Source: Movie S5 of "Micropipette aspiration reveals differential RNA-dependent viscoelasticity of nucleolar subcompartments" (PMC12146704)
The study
The authors isolate nuclei (germinal vesicles) of stage V-VI Xenopus laevis oocytes into mineral oil, insert a glass micropipette, and pull on single nucleoli with known suction to measure the mechanical properties of their subcompartments.

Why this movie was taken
It is an example of a constant-pressure aspiration test on the dense fibrillar component (DFC), in an untreated nucleolus (no RNase), at 20 Pa. In these tests the nucleolus starts partly inside the pipette; suction is applied as one step and later turned off (when, or whether the turn-off is within this movie, is not stated). Green: FIB1-eGFP, labels the DFC. Magenta: NPM1-RFP, labels the outer granular component (GC). The fibrillar center, inside the DFC, appears as spots of low FIB1 signal. The pipette (opening about 1 to 2 µm) can look slightly green from adsorbed FIB1-eGFP. Confocal, single panel; printed clock in min:s, 00:00 to 06:40, 201 frames, about 2 s apart. Scale bar 5 µm.

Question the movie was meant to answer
How does the DFC deform over time under constant suction pressure?

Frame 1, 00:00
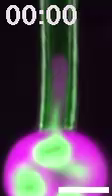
This nucleolus is a layered condensate that builds ribosomes. rDNA sits in the fibrillar centers and is transcribed at their borders. Nascent rRNA is processed in the dense fibrillar component (DFC), where fibrillarin (FIB1) acts, and pre-ribosomal particles mature further out in the NPM1-rich granular component (GC). No membrane separates the layers. In frog oocytes the GC is known to behave as a liquid, with several DFC bodies embedded in it, as here: at least three or four FIB1 domains lie within one rounded NPM1 mass, and two show a FIB1-poor fibrillar center.

The test asks whether the DFC, pulled at a constant 20 Pa, flows without limit like a viscous liquid, stretches to a plateau like an elastic solid, or does something in between. Its rRNA, still intact, could plausibly act as a connecting network.

The nucleolus is already partly aspirated. A column of GC fills the lumen ahead, about 7 to 8 µm from the mouth, and behind it the nearest DFC sends a tapered tongue roughly 2 to 3 µm into the opening while its body stays rounded just outside. The fibrillar center in that body is a slanted streak, which may reflect strain or just its native shape. One frame cannot tell whether the tongue is advancing or at rest.

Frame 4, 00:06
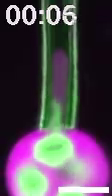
The DFC is now creeping into the pipette, which answers the question left open at the start: the tongue was not at rest. Over 6 s its tip advances by about 0.5 µm, to nearly 3 µm inside the mouth, and the thin spike becomes a broader, blunter plug. The GC column ahead moves up by a similar amount, mostly between 2 and 4 s, so the two phases are probably drawn in together, the low-viscosity GC leading and the DFC following.

The DFC body outside keeps its size and rounded outline, but its rear edge moves about 0.2 µm toward the mouth. Part of the tip's gain is therefore the whole body sliding forward through the soft GC, and only the rest is stretching near the mouth. An early advance like this fits either an elastic stretch or the start of viscous flow; only the later time course can separate them.

The fibrillar center thickens and tilts slightly. One neighbouring DFC body dims and rounds, probably by leaving the focal plane, while the other only drifts sideways, mostly along with the whole nucleolus. Neither is drawn in as the front body is.

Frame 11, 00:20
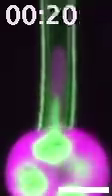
The whole DFC body is now sliding toward the pipette. Its rear edge moves about 0.2 µm in 14 s, as much as the tongue's tip, so the DFC's total length barely changes in this interval. Because the left-hand neighbour of the front body hardly moves along the pipette axis, the aspirated DFC is probably sliding through the liquid GC instead of carrying the nucleolus with it.

The body's face toward the pipette is also drawn into a cone that runs smoothly into the tongue. The FIB1 phase stays continuous and tapered instead of breaking off, so it is probably cohesive enough to pass tension from the tongue to the body, perhaps through rRNA-protein contacts.

The tip's advance is slower than in the first 6 s, and the GC column ahead gains about 0.3 µm, also more slowly. Slowing fits a viscoelastic response, but it is too early to tell a plateau from slow flow.

The fibrillar center fades, then reappears fainter and nearer the mouth, while a neighbouring DFC body brightens and dims again. Focus probably explains the brightness changes, as it may the blunt plug noted earlier, since the tongue is pointed again; the fibrillar center's shift also matches the body's forward slide.

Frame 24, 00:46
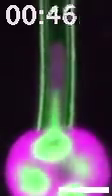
The DFC now stretches as well as slides under the steady 20 Pa pull. Its tongue gains about 0.7 µm in 26 s, to nearly 4 µm inside the mouth, while the rear edge of the body follows by only about 0.2 µm, so the DFC as a whole lengthens by roughly 0.5 µm. The tip's rate, near 0.03 µm/s, is somewhat below the average up to 00:20 and shows no sign of a plateau yet. Sustained creep after a faster start points to a viscous contribution, although a slow elastic component could still be relaxing.

The body is feeding the tongue: its cone extends further into the mouth and the tongue's base thickens. The FIB1 phase stays continuous, so its molecular contacts probably rearrange or stretch without breaking apart. The fibrillar center is carried about 0.2 µm toward the mouth inside the body and shows no clear elongation, so strain there is probably still small.

The GC column ahead advances less, about 0.4 µm, and its rate has fallen to less than half of that up to 00:20. The neighbouring DFC bodies stay nearly in place along the pipette axis, so the deformation remains local to the aspirated one.

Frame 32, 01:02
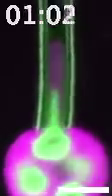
The visible tip of the DFC has nearly stalled over these 16 s, although nothing indicates that the suction has changed. It gains only about 0.1 µm and stays just under 4 µm inside the mouth, whereas the rate up to 00:46 would have added about 0.4 to 0.5 µm. The DFC is not at rest, however: the rear edge of its body moves another 0.1 µm or so toward the mouth, and the GC column ahead gains 0.1 to 0.2 µm. The whole system is therefore still creeping in, more slowly, and part of the tip's halt may be a faint, pointed end that hides a small advance.

Such slowing may mean that an elastic element, perhaps an rRNA-linked FIB1 network, is taking up more of the load, or that a viscous DFC is simply flowing more slowly. Sixteen seconds cannot establish a plateau.

The DFC body keeps its cone and rounded rear, and the tongue neither thins nor breaks, so the material remains cohesive. The fibrillar center looks sharper but not clearly longer, which probably reflects focus rather than added strain.

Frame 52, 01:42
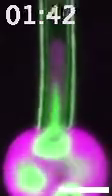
The DFC is still creeping, so the stall at 01:02 was not a plateau. Its tongue gains about 0.5 µm in 40 s, reaching roughly 4.3 µm inside the mouth. Most of that gain appears in the first 8 s, as the tongue brightens, so the faint tip probably hid some advance at 01:02; in the remaining half minute it adds only about 0.2 µm. The average rate, near 0.013 µm/s, is less than half of that up to 00:46, so the creep is clearly slowing. Continued creep under constant load favours a viscous contribution, with slow elastic relaxation still possible.

The tongue also fills out along its shaft without breaking, so FIB1 material may be flowing in as well as stretching, though focus also affects its brightness. The body's rear edge moves toward the mouth by only about 0.1 µm, while the fibrillar center moves by about 0.2 µm. The material ahead of the rear edge is thus moving faster than the rear itself, as expected if the body is being stretched and not just pushed along.

The GC column's leading end gains 0.1 to 0.2 µm, less than the DFC tip, which shortens the clear GC stretch between them. The GC may be making room by slipping back around the thin tongue, although its edges are blurred.

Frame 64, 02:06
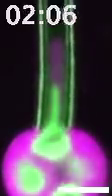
The DFC's advance has paused again. Its tip stays about 4.3 to 4.4 µm inside the mouth throughout these 24 s, whereas the average rate from 01:02 to 01:42 would have added roughly 0.3 µm. Averaged from 00:46 to now, the creep is below 0.01 µm/s, less than a third of the earlier rate. Such slowing fits a growing elastic restoring force, possibly from an rRNA-linked network, but a viscous DFC could also slow if drag or interfacial tension took up more of the pull.

The tongue changes shape instead, from a sharp spike to a more even shaft with a blunter tip. FIB1 material may still be redistributing into it, although a small focal shift could also contribute. The GC column's leading end gains only about 0.1 µm and the body's rear edge does not move, so neither phase is streaming in. The fibrillar center switches between streak and spot, and a neighbouring DFC body brightens then dims; these probably reflect rotation or focus rather than accumulating strain.

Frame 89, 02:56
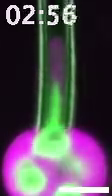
The DFC is still creeping, but slowly, so the pause at 02:06 was not a final plateau. Its tip gains about 0.3 to 0.4 µm in 50 s, to roughly 4.6 to 4.7 µm inside the mouth, nearly all of it by 02:28. The average is near 0.007 µm/s, about a quarter of the rate up to 00:46. A fast start followed by prolonged, slowing creep suggests a viscoelastic material, with elastic contacts, perhaps in an rRNA-linked network, carrying load while others rearrange. Increasing drag in the pipette could also slow a purely viscous DFC.

The body continues to feed the tongue: the base inside the mouth thickens by about a tenth into a broader cone. The body's rear edge follows by less than 0.1 µm, so this advance comes almost entirely from lengthening and not from the whole body sliding. The fibrillar center also moves slightly toward the mouth and now looks more compact, without being drawn into the tongue; rotation or focus could explain its shape. The GC column ahead advances by at most 0.1 to 0.2 µm, so it is not streaming in.

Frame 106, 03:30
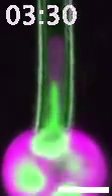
The DFC is still creeping, at a rate close to the measurement limit. Its tip gains only about 0.1 to 0.2 µm in 34 s, to roughly 4.7 to 4.8 µm inside the mouth, mostly by 03:18, and then holds. This is no faster than the slow rate in the last note and perhaps slower, so the late response is neither free flow nor a proven plateau. Elastic contacts that still rearrange slowly would explain it, although increasing drag on a viscous DFC remains possible.

The tongue becomes slimmer and more sharply pointed but stays continuous with the body, whose rear edge barely moves. The small advance may therefore come more from stretching than from new FIB1 material, though focus also affects the tongue's apparent width. The fibrillar center changes from spot to broad streak at the tongue's base without entering it, so strain is not clearly established.

The GC column's leading end does not advance, yet the column widens by about a tenth from about 03:08 onward. GC may be refilling it around the tongue, or the focal plane may now cross a thicker part.

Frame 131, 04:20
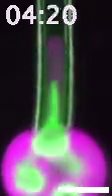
The DFC's tip has now stopped advancing within the measurement limit. It stays about 4.8 µm inside the mouth for the whole 50 s, with only frame-to-frame flicker of about 0.1 µm, although the slow creep of the last two notes would have added roughly 0.25 µm. This is the longest hold so far. If the 20 Pa suction is still on, elastic resistance, possibly from an rRNA-linked network, probably now carries most of the load. The 24 s hold at 02:06 gave way to renewed creep, so this plateau remains provisional.

The tongue also keeps its thin, pointed form without retracting, rounding up or breaking, so there is no sign of the load being released. The GC column's leading end is stationary too. Because the GC is liquid, the DFC body seated across the mouth may be plugging its supply, and resistance there could also contribute to the hold.

The body itself may not be quite at rest: its rear edge moves by about 0.1 µm at most, and the FIB1-poor zone shifts by about 0.2 µm to lie just outside the mouth, where it spreads and loses its outline. The body may still be settling into the mouth, although the signal also dims where the glass covers it, so part of this shift could be optical.

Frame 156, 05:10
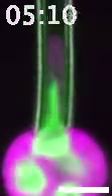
The DFC is still holding against the pull. Its tip stays about 4.8 µm inside the mouth for another 50 s, so it has gained no more than about 0.1 µm in the 100 s since 03:30. The slow creep before then would have added roughly 0.5 µm. This makes the plateau more convincing than at 04:20, since the hold is now about four times longer than the pause at 02:06. An elastic contribution, perhaps from an rRNA-linked network, is therefore more likely, although drag, wall adhesion or a plugged mouth could also halt a viscous DFC.

The tongue neither recoils nor breaks, so nothing indicates that the suction has been released. At the end it looks like a more even shaft with a faint haze ahead of its tip, too brief to count as renewed advance. The GC column's leading end and the body's rear edge move by about 0.1 µm or less. A neighbouring DFC body blurs into a streak behind the aspirated one, probably by drifting out of focus rather than fusing.

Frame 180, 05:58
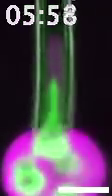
The DFC is still holding, with at most a trace of creep. Its tip now lies about 4.8 to 4.9 µm inside the mouth, a gain of roughly 0.1 µm that appears by 05:18 and does not grow afterwards. The haze ahead of the tip at 05:10 was therefore probably the faint end of the tongue itself. In the nearly 150 s since 03:30 the DFC has gained no more than 0.1 to 0.2 µm, where the earlier slow creep would have added about 0.7 µm. If suction is unchanged, this strengthens the case for an elastic load-bearing element, perhaps an rRNA-linked network, though wall adhesion or a plugged mouth could still stop a viscous DFC.

The tongue stays continuous and does not recoil, so release of the load is not evident. The GC column's leading end is stationary. One neighbouring DFC body reveals a fibrillar center and the blurred one becomes rounder, probably through rotation or focus, since the pipette walls also blur at the end.

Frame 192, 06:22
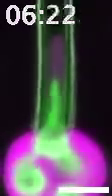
The DFC is still holding against the pull and did not visibly deform over these 24 s. Its tip stays about 4.8 to 4.9 µm inside the mouth, so in the roughly 170 s since 03:30 it has gained no more than 0.1 to 0.2 µm, where the slow creep before then would have added about 0.85 µm. If suction is unchanged, the whole record looks like creep that decays to a near-plateau, as expected if elastic contacts, perhaps in an rRNA-linked network, come to carry the load. Wall adhesion or a plugged mouth remains possible, and only recoil after release would show how much of the stretch is stored elastically.

The tongue shows no recoil or break, and the GC column's leading end is stationary. A blurred neighbouring DFC body now seems to adjoin the rear corner of the aspirated one, but its outline fluctuates, so overlap out of focus is likelier than fusion.

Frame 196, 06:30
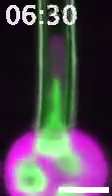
The DFC is still holding, with no visible advance or recoil. Its tip stays about 4.8 to 4.9 µm inside the mouth, and the GC column's leading end is stationary. These 8 s say little by themselves, because even the slow creep before 03:30 would have added only about 0.04 µm, too little to see. They do extend the near-plateau to 180 s and give no sign that the load has been released, so creep that decays as elastic contacts take up the pull remains the likeliest reading, with wall adhesion or a plugged mouth still possible.

The tongue changes from an uneven shaft to a smooth spike on a broader base. With the tip and the body's rear edge fixed, this is more likely a slight sideways or focal shift than new FIB1 material flowing in. The blurred neighbouring DFC body still touches the rear corner of the aspirated one but keeps its own dimmer, rounded outline, which again argues against fusion.

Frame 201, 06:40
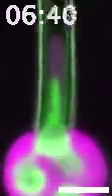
The DFC ends the record still holding against the pull. Its tip stays about 4.9 to 5.0 µm inside the mouth with no measurable gain over these 10 s, and the GC column's leading end is stationary. The tongue turns from a spike back into a more even shaft without advancing, which supports a focal or sideways shift rather than inflow. The neighbouring body's fibrillar center blurs and the other DFC neighbour dims, probably for the same reason.

Overall, the tip moved in by about 2.0 to 2.3 µm after 00:06, roughly two-thirds of it by 01:42, then crept ever more slowly. Since 03:30 it has gained only about 0.2 µm, near 0.001 µm/s, some thirty times slower than in the first 46 s. If suction stayed constant, this favours a viscoelastic DFC whose elastic contacts, perhaps in an rRNA-linked network, limit flow. No recoil is seen, so the movie cannot show how much strain is recoverable or exclude wall adhesion or a plugged mouth, and the role of rRNA needs the RNase comparison.

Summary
The nucleolus is a layered condensate: DFC bodies containing fibrillar centers sit in a continuous NPM1-rich GC. Suction at the mouth draws in both phases, with a GC column leading and the nearest DFC body following as a narrow tongue. The tongue reaches 2 to 2.6 µm inside at 00:00, nearly 4 µm by 00:46, about 4.3 µm by 01:42 and 4.7 to 4.8 µm by 03:30. It then gains only about 0.2 µm up to 06:40, without breaking or recoiling.

The DFC both slides and stretches. Its rear edge travels about 1.1 µm toward the mouth, some 0.8 µm of it by 01:02, so in the first 20 s much of the tip's gain is movement of the whole body. The DFC then lengthens, by about 1.1 µm in all, and after 01:42 lengthening provides most of the small further advance. The neighbouring DFC bodies shift far less along the axis and show no comparable deformation. Elastic contacts, perhaps involving rRNA, probably limit further flow.

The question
The movie answers this partly. The DFC creeps inward quickly at first, then ever more slowly, and nearly stops: the tip's advance decays with a time constant of about a minute and leaves a residual creep near 0.001 µm/s. The frames at 00:00, 01:02 and 02:56 show most of the advance; those at 05:58 and 06:40 show almost the same tip position. If suction stayed at 20 Pa, this resembles a viscoelastic material approaching a plateau more than a freely flowing liquid.

The paper's other movies limit that reading. In Movie S2, also at constant pressure, one DFC creeps slowly, then speeds up and passes right into the pipette, and the next is still lengthening, ever more slowly, after about 9 min. In Movie S4 an ejected DFC shortens over minutes, from about 11 to under 6 µm in 10 min, with no instant elastic recoil. The near-plateau here may therefore be slow flow under a modest pull as much as a solid limit.

The movie does not settle this. The tongue was already inside at 00:00, so any instantaneous response is missed; pressure is not displayed, and no release or recoil is seen. Very slow creep, interfacial tension, resistance at the mouth, or adhesion there could mimic elasticity. One untreated nucleolus cannot establish a role for rRNA.

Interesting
1. The tongue stays about 0.8 µm wide, roughly half the width of the GC column, and does not round up or break for minutes. In the RNase-treated nucleolus of Movie S9, FIB1 material inside the pipette rounds into a bulb and then appears to separate from the body. The contrast fits an RNA-dependent network, but high viscosity with low DFC-GC tension could also preserve the tongue. Its narrowness makes wall adhesion along the shaft less likely. Moderately sure; test with z-stacks, release of suction, and photobleaching of FIB1 in the tongue.

2. The fibrillar center moves about 1.5 µm, more than the rear edge and less than the tip, and ends near the mouth without clearly entering the tongue. It therefore behaves like a marker carried inside a stretching body, so strain reaches well behind the mouth. Its streak shape is probably native, because a DFC that is not aspirated in Movie S1 shows a similar one. Low to moderate confidence, because focus and the glass edge alter its outline; test with a fibrillar center marker, such as a polymerase I subunit, and strain mapping from bleached stripes.

3. The GC column, although GC is known to be liquid, advances only about 2 µm, on the same time scale as the DFC, and also stalls. In Movie S1, where GC is drawn in without a DFC at the mouth, the column keeps advancing at about 0.04 µm/s for two minutes, though possibly at another pressure. The DFC body here probably plugs the mouth and limits GC supply, so part of the resistance may be hydraulic. Moderately sure; test by aspirating GC away from any DFC at 20 Pa, and by varying pipette diameter.

